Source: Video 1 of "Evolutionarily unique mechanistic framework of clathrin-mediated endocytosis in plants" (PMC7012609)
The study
The authors combine electron microscopy of root protoplasts with live imaging of Arabidopsis roots and hypocotyls to describe how clathrin-coated vesicles form at the plasma membrane and are trafficked, and to test what part actin plays.

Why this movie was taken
It is a close-up of actin and clathrin filmed together near the cell surface. It shows hypocotyl epidermal cells of Arabidopsis seedlings (3-day-old, dark-grown, per the methods) by dual-channel TIRF microscopy, which illuminates only about the outermost 100 nm. No drug treatment is stated. ABD2-GFP labels actin filaments (presumably green); CLC2-mKO labels clathrin light chain 2 (presumably red/orange). In this study, clathrin label marks small foci at the plasma membrane and also larger early endosome/trans-Golgi network structures. Single merged panel; the two channels are acquired sequentially. The printed clock, in seconds, runs from 0.0 to 44.5, about 0.5 s per distinct frame. Scale bar 1 µm.

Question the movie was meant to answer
How do actin filaments and clathrin-labelled spots near the plasma membrane behave relative to each other in space and time?

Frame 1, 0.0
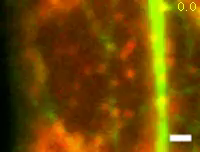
These hypocotyl epidermal cells internalize membrane and cargo by clathrin-mediated endocytosis. Clathrin triskelia, whose light chain CLC2-mKO reports, assemble around a budding pit at the plasma membrane; the vesicle then pinches off, uncoats and delivers cargo to the early endosome/trans-Golgi network (TGN), which carries clathrin of its own. Just beneath lies cortical actin, marked by ABD2-GFP: fine filaments, plus bundles along which myosins drive organelle streaming in plant cells. In yeast, actin supplies force to bend membrane against turgor. Whether plant cells, also under high turgor, need it is the question here, so the test is whether filaments meet clathrin foci as these form and leave, or mainly guide structures already inside.

At the start, actin is dominated by one thick, straight bundle, with only faint, short filament segments elsewhere. Small CLC2 foci, probably coated pits, dot the cortex beside it, mostly without bright actin on them. A brighter elongated body nearly 1 µm long is too large for a single pit and is probably TGN. Broad clathrin-rich zones at the margins may be thicker cytoplasm holding endosomes and soluble clathrin. Patches of overlap along the bundle could be clathrin bodies on it, but one frame cannot separate attachment from chance overlap.

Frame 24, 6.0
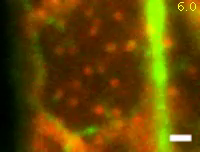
Coated pits and cortical actin are running on different timescales here. Most small CLC2 foci hold their positions for the full six seconds, as expected for pits anchored in the plasma membrane, and some brighten, perhaps as coat is added. Fine actin, by contrast, rearranges within a second or two: a broken strand passes among the central foci at 1–2 s and is largely gone by 4 s, yet foci beside it stay put. A short filament at the lower cytoplasmic edge appears and persists. So these pits do not need a lasting, visible filament to stay in place, though sparse or brief actin could escape detection.

One bright focus behaves differently, shifting, blurring and vanishing by about 4 s, more like a mobile endosome than a pit. The elongated body resolves into two parts, then mostly one compact spot, so it may have been adjacent structures rather than a single TGN. Clathrin-rich cytoplasm spreads in beside the lower bundle from 3–5 s, probably by streaming.

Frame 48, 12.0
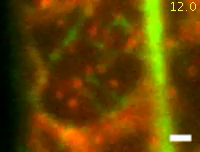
Clathrin coats are turning over pit by pit while actin remodels around them. At the lower left, three small CLC2 foci hold their places, and two of them are clearly brighter by 12 s, consistent with coat growth, without lasting bright actin on them. A bright focus near the lower cytoplasmic edge stays put but loses about a third of its signal at 8.5 s, as the actin patch beside it extends onto it. At 10.5 s a straight filament about 2 µm long runs through the focus, which weakens and drifts slightly at 11.0 s and is gone by 12 s: probably a vesicle that pinched off and uncoated, or left the evanescent field. Actin contact here coincides with the dimming and loss, so a late role is possible. The cytoplasmic margin was shifting there too, and by 11.5 s the filament's upper end meets one of the lower-left foci, which remains.

The short filament at that edge fades around 10 s, so it lasted only seconds. Meanwhile a new strand takes shape near the upper left at 8–12 s, and no row of foci forms along it. The lower clathrin-rich cytoplasm settles into a smooth, partly actin-lined margin, probably a streaming layer reshaped against the vacuole. The main bundle persists throughout.

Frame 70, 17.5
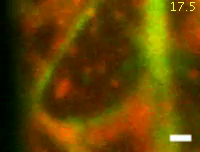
The cortex is reorganizing its actin while large clathrin carriers move and the small pits stay put. The upper-left strand fills in by about 14.5 s and thickens into one continuous cable reaching the lower-left margin, probably by filament bundling or by sliding into the evanescent field. The main bundle meanwhile dims and broadens, most clearly by 17.5 s, perhaps loosening or lifting away from the membrane. Fine strands between them have mostly faded.

The three lower-left CLC2 foci now look less like independent pits. They draw together from 15.0 s, the upper one jumping roughly 0.4 µm in half a second and the lower one shifting about 0.3 µm. At 16.5 s a single body, soon nearly 1 µm long, covers the sites of the upper and left foci. The lower focus disappears in the same half-second, so whether it joined or left is not seen. That makes my coat-growth reading less secure: they may be endosome/TGN elements clustering or fusing, though a larger body collecting vesicles is also possible. Other work describes clathrin-coated vesicles gathering into large mobile clusters after scission [PMC13176895]. No bright filament touches them. The right-hand focus stays anchored throughout, as a pit would, while actin changes around it.

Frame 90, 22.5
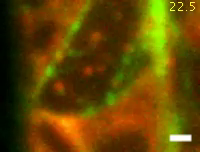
A brief focus shift shows that these structures occupy different depths. Near 20 s the CLC2 foci and the left-hand cable blur out while the main bundle, already sharp at 19.0 s, stays narrow and bright, so the bundle probably lies deeper than the pits. The bundle's dimming at 17.5 s, which I read as loosening, was therefore probably a focus effect.

Once focus returns, the CLC2 foci come back where they were. The central pair sits at its old sites, one member now brighter, as expected of membrane-anchored pits. The right-hand focus, dim by 18 s, is also back at its site from 21.0 s and remains at 22.5 s. A beaded actin strand now runs past it, linking the main bundle to the lower cytoplasmic edge and overlapping it at 21.5–22.5 s, yet the focus neither moves nor disappears. Filament contact is therefore not enough to release it within these seconds.

The clustered lower-left body is now a compact spot with faint actin at its edge, suggesting an endosome/TGN or vesicle cluster that tilted, condensed or partly departed. A focus higher up, faint before the blur, returns brighter at 21.0 s without a bright filament and has shifted about 0.2 µm by 22.5 s.

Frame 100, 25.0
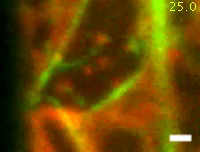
The cortical actin is being re-bundled faster than the clathrin foci turn over. The beaded strand linking the main bundle to the lower cytoplasmic edge gathers against that edge, and by 24.5 s a straight, brighter bundle lines it, suggesting lateral bundling or myosin-driven pulling. The right-hand focus stays beside this bundle until 24.5 s, then merges with the advancing cytoplasmic margin at 25.0 s. A short spur on the left-hand cable, present at 22.5 s, extends as a faint beaded strand just over 2 µm long by 23.5 s and thickens by 24.5 s. Its tip gains roughly 1 µm in a second, close to the 1.25 µm/s and more reported for filament growth in dark-grown hypocotyl cells [PMC13280191], but sliding into the evanescent field would look similar.

A fine filament briefly links the lower-left CLC2 body to the edge, then fragments as that body becomes diffuse, suggesting a TGN/endosome associated with actin, although overlap remains possible. The upper focus wobbles by about 0.3 µm near the new strand's tip, more like an endosome than a pit.

One central focus stays fixed without a bright filament. Its partner appears shifted about 0.3 µm at 25 s, so my reading of both as membrane-anchored pits is less secure, unless a newcomer replaced it.

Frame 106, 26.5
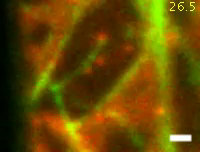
The cortical actin is being re-wired by sliding and junction changes, and most clathrin foci barely respond. The strand off the left-hand cable loses its attachment by 25.5 s and thickens at 26.0 s. By 26.5 s it meets a new junction about 1 µm further down. Such quick repositioning suggests myosin-driven sliding or filament swinging, and makes simple tip growth less likely than I suggested for this strand. That junction also carries a new link to the lower cytoplasmic edge, where an actin-rich node forms while the edge bundle dims, perhaps as filaments are redistributed or leave the evanescent field.

The strand now passes beside the central CLC2 pair and its tip meets the upper focus, yet all three shift by no more than about 0.2 µm. They are therefore not visibly dragged by it, although brief contact remains possible. The right-hand focus, by contrast, is gone by 25.5 s, with the edge bundle lying within about 0.3 µm of its site. That could be vesicle release or displacement by the shifting margin; one coincidence does not show that actin caused it. The diffuse lower-left body is gone by 26 s, consistent with a TGN/endosome dispersing or moving deeper. Near the main bundle, an actin patch thins while a compact CLC2 focus remains.

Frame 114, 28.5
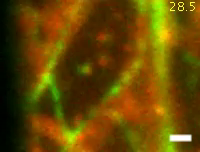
The cortical actin is dismantling the strand that ran past the central CLC2 foci, and the foci outlast it. Gaps open by 27.0 s. By 27.5 s only a stub at the junction and a segment between the central pair remain, and by 28.5 s the stub is gone and the segment is a compact patch. In other plant cells, cortical filaments are mostly lost by severing, which fits these internal breaks, though parts could also have left the evanescent field.

The upper focus and central pair stay within about 0.2 µm, so the strand was not holding them in place. The patch now overlaps the lower member of the pair; it is probably a strand remnant, but brief actin association with a pit cannot be excluded.

Meanwhile the link to the lower edge survives and its upper end joins the left-hand cable, perhaps by sliding or zippering. A larger CLC2 body shifts about 0.3 µm onto the main bundle, more like an endosome/TGN than a pit.

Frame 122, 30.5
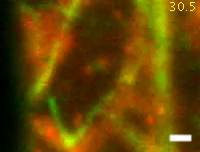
The cortical actin keeps coming apart and reconnecting, while the central CLC2 pair stays put. The actin patch that overlapped the lower focus at 28.5 s leaves it within a second and by 29.5 s lies between the pair, about 0.5 µm away. By 30.0 s it overlaps the upper member instead. Both foci remain nearly in place, though dimmer by 30.5 s. The patch's drift from one focus to the other fits a passing strand remnant better than actin holding either pit, but contact with the upper member continues and cannot be dismissed. The focus higher up disappears by 29.0 s; together with its earlier wobble, this fits an endosome leaving the evanescent field, though fast uncoating is possible.

The link to the lower edge detaches from the left-hand cable around 29.5–30 s, and its free end draws back toward the actin node, probably by unzippering, severing or sliding. The cable itself straightens. Just above the node, between its two actin arms, a faint CLC2 focus brightens by 29.5 s and then holds its position.

On the main bundle, the large CLC2 body shifts upward by 29.0 s and is gone from that site by 29.5 s. That fits actin-guided endosome/TGN transport, but its path cannot be followed continuously.

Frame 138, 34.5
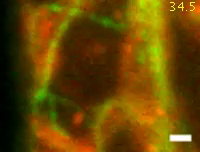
The cortical actin is rebuilding its network, and the last well-tracked CLC2 pair is lost. Both central foci blur at 31.0 s and give way to one diffuse CLC2 patch, nearly 1 µm across, which shifts by about 0.4 µm by 32.5 s and lingers faintly; the actin patch beside them fades too, while the lower filaments stay sharp. Two foci blurring together suggests a local move out of the evanescent field, or a larger, deeper endosome or vesicle cluster at their site, more than two independent scissions. The lower focus had lasted at least 31 s, compatible with the 35 s mean reported for endocytic events in hypocotyls [PMC13176895], but pit identity remains unproven.

The strand right of the actin node loses its upper part by 31.5 s. Its free end then retreats almost 1 µm by 33.0 s, consistent with severing or pulling, before the cytoplasmic margin reshapes into an arch. Meanwhile, a transverse strand links the left-hand cable toward the main bundle from 31.5 s and strengthens. It passes a CLC2 focus that was already there and barely moves.

The focus above the lower edge brightens in place, pit-like though rather large. A faint filament from the cable's lower end nears it only by 34.5 s, so contact with that filament did not start the brightening, though the node's actin arms lay on either side of it.

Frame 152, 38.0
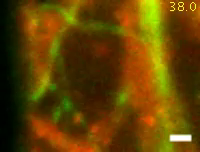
The cortical actin is pulling together at the top of this region while fragmenting lower down, and the fixed CLC2 focus above the lower edge outlasts its contact with it. The filament from the cable's lower end reaches that focus by about 35.5 s and breaks into patches from 37.5 s. The focus dips at 37.5 s but is distinct again at 38.0 s, smaller than at 34.5 s, and does not move. In yeast and animal cells actin often arrives just before scission, but here no loss follows within 2.5 s of contact, so a filament sweeping past is the simpler reading. A second CLC2 focus appears about 0.9 µm away at the lower margin from 36.0 s and is clear by 37.0 s, near where the arch's left limb had its foot. It could be a new pit, or one uncovered as cytoplasm and actin drew back.

The arch loses its right limb by 36.0 s. Its left limb straightens, then shrinks to a patch left about 0.5 µm higher, probably by severing and pulling. Meanwhile the transverse strand becomes continuous to the main bundle, and the left-hand cable bows and thins unevenly, perhaps as its tension changes. Clathrin-rich cytoplasm fills in beside the main bundle, probably by streaming, rather than as new pits.

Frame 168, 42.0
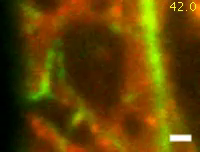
The cortical actin has shifted its connections from the top of this region to the bottom, stringing two fixed clathrin foci along one strand. By 39.0 s the scattered patches align into a filament from the cable's lower end, and by 40.0 s it continues through both foci to the lower margin. The sparse filaments may have been bundled or pulled taut there by myosin.

The upper focus dips briefly at 39.0 s and recovers by 40.0–40.5 s, too quick a reversal for uncoating. Neither focus moves more than about 0.1 µm, consistent with membrane anchoring. The upper site becomes a branched actin node by 41.0 s. Its CLC2 signal then falls by about a quarter but is still a distinct focus at 42.0 s, partly hidden by overlapping actin and by clathrin-rich cytoplasm streaming in. Its neighbour on the same strand keeps its brightness. Two seconds or more of filament contact therefore releases neither focus, which argues against contact alone being a trigger, though late actin recruitment at the upper one is still possible.

Meanwhile, the transverse strand fades to a patch and the cable's upper part breaks, probably by severing. The main bundle sharpens, perhaps through a deeper focus.

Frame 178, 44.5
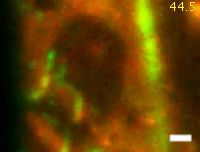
The cortical actin is shortening its link to the clathrin foci, and the upper focus stays with the strand's end. CLC2 remains a compact focus there throughout, but after 43.0 s its centre shifts about 0.25 µm by 44.5 s, following the end of the strand as the part above bows into a curve. Below the focus the strand breaks up between 43.0 and 44.0 s, consistent with severing and released tension. A focus that had held still for over ten seconds and moves when its strand recoils may be physically linked to actin, more like an endosome or a released vesicle than an anchored pit; brighter cytoplasm and actin overlapping it could also bias its apparent centre. The neighbouring focus dims in place as the strand is lost, so release cannot be told from a focus change.

The main bundle's lower half fades after 43.0 s, by thinning or lifting away, yet a CLC2 focus beside it stays put.

Across the movie, actin remodels within seconds and meets clathrin structures intermittently. A few losses coincide with nearby actin, but many contacts pass without loss and no consistent link emerges. That argues against an obligate role but, without perturbation in this movie, does not exclude one.

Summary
In these hypocotyl epidermal cells, clathrin assembles on plasma-membrane pits and on endosome/TGN bodies, while actin forms a changing network of bundles and fine strands beneath the membrane. The two systems kept different timescales. One thick bundle dominated at 0.0 s. A left-hand cable formed by 14.5–17.5 s, while two of three gathering CLC2 foci gave way to one body nearly 1 µm long and the third disappeared. Around 20 s a focus shift blurred the foci but left the main bundle sharp, so it probably lies deeper; the foci then returned at their old sites. From 22.5 to 28.5 s a strand grew or slid past the central foci, formed a junction and broke up, probably by severing. One central focus stayed fixed, the other shifted about 0.3 µm, and both blurred into a diffuse CLC2 patch near 31 s. Filaments later linked (31.5–40 s) and fragmented (43–44.5 s), while a focus above the lower edge held its place until about 43 s, then shifted with the end of its strand. Clathrin-rich cytoplasm repeatedly changed shape around the cable and bundle, probably by streaming.

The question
Partly answered. Actin and CLC2 structures share the cortex and meet intermittently, with no consistent link between filament contact and a focus appearing, moving or leaving. Against a trigger: the right-hand focus survived a strand across it (21.5–22.5 s), the central pair outlasted a strand (26.5–28.5 s), and two foci on one filament persisted (40–42 s). Compatible with a late role: a focus dimmed at 8.5 s as actin reached it and was lost by 12 s after a filament crossed it, the right-hand focus vanished beside a new bundle at 25.5 s, and an actin patch lay on the upper central focus just before the pair was lost. Larger bodies overlap the main bundle (28.5 s), suggesting but not proving actin-guided transport. Few foci, uncertain pit identity and focus changes limit this movie, which has no perturbation. A companion movie with latrunculin B still shows CLC2 foci with almost no filaments left, and a review reports unchanged endocytic dynamics after actin disruption, with actin acting in trafficking after scission [PMC13176895].

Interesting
1. Three CLC2 foci draw together at 15.0–16.0 s and one body replaces two of them by 16.5 s, without bright actin touching them. This could be endosome/TGN fusion, or a larger body collecting released vesicles. Moderately sure of the gathering, unsure of the cause and of the third focus's fate. Test: add TGN and plasma-membrane adaptor (TPLATE or AP-2) markers, with and without latrunculin B.

2. Two long-lived foci blur together near 31 s into one diffuse CLC2 patch that shifts about 0.4 µm, while lower filaments stay sharp. They may have left the membrane region together or been joined by a larger, deeper body; a local tilt could do the same. Low confidence. Test: TPLATE labelling plus fast three-dimensional imaging.

3. The focus above the lower edge moves about 0.25 µm with its strand's end after the strand breaks (43–44.5 s), hinting at a physical link. Low confidence, because cytoplasm brightens around it. Test: sever single filaments by laser and track CLC2 with TPLATE.

4. Actin often lines the margin of clathrin-rich cytoplasm, curved at 17.5 s, straight at 26.5 s and arched at 34.5 s. Filaments may shape streaming cytoplasm against the vacuole, or simply be carried with it. Fairly sure of the association, not of causation. Test: label the tonoplast and inhibit or mutate myosin XI.

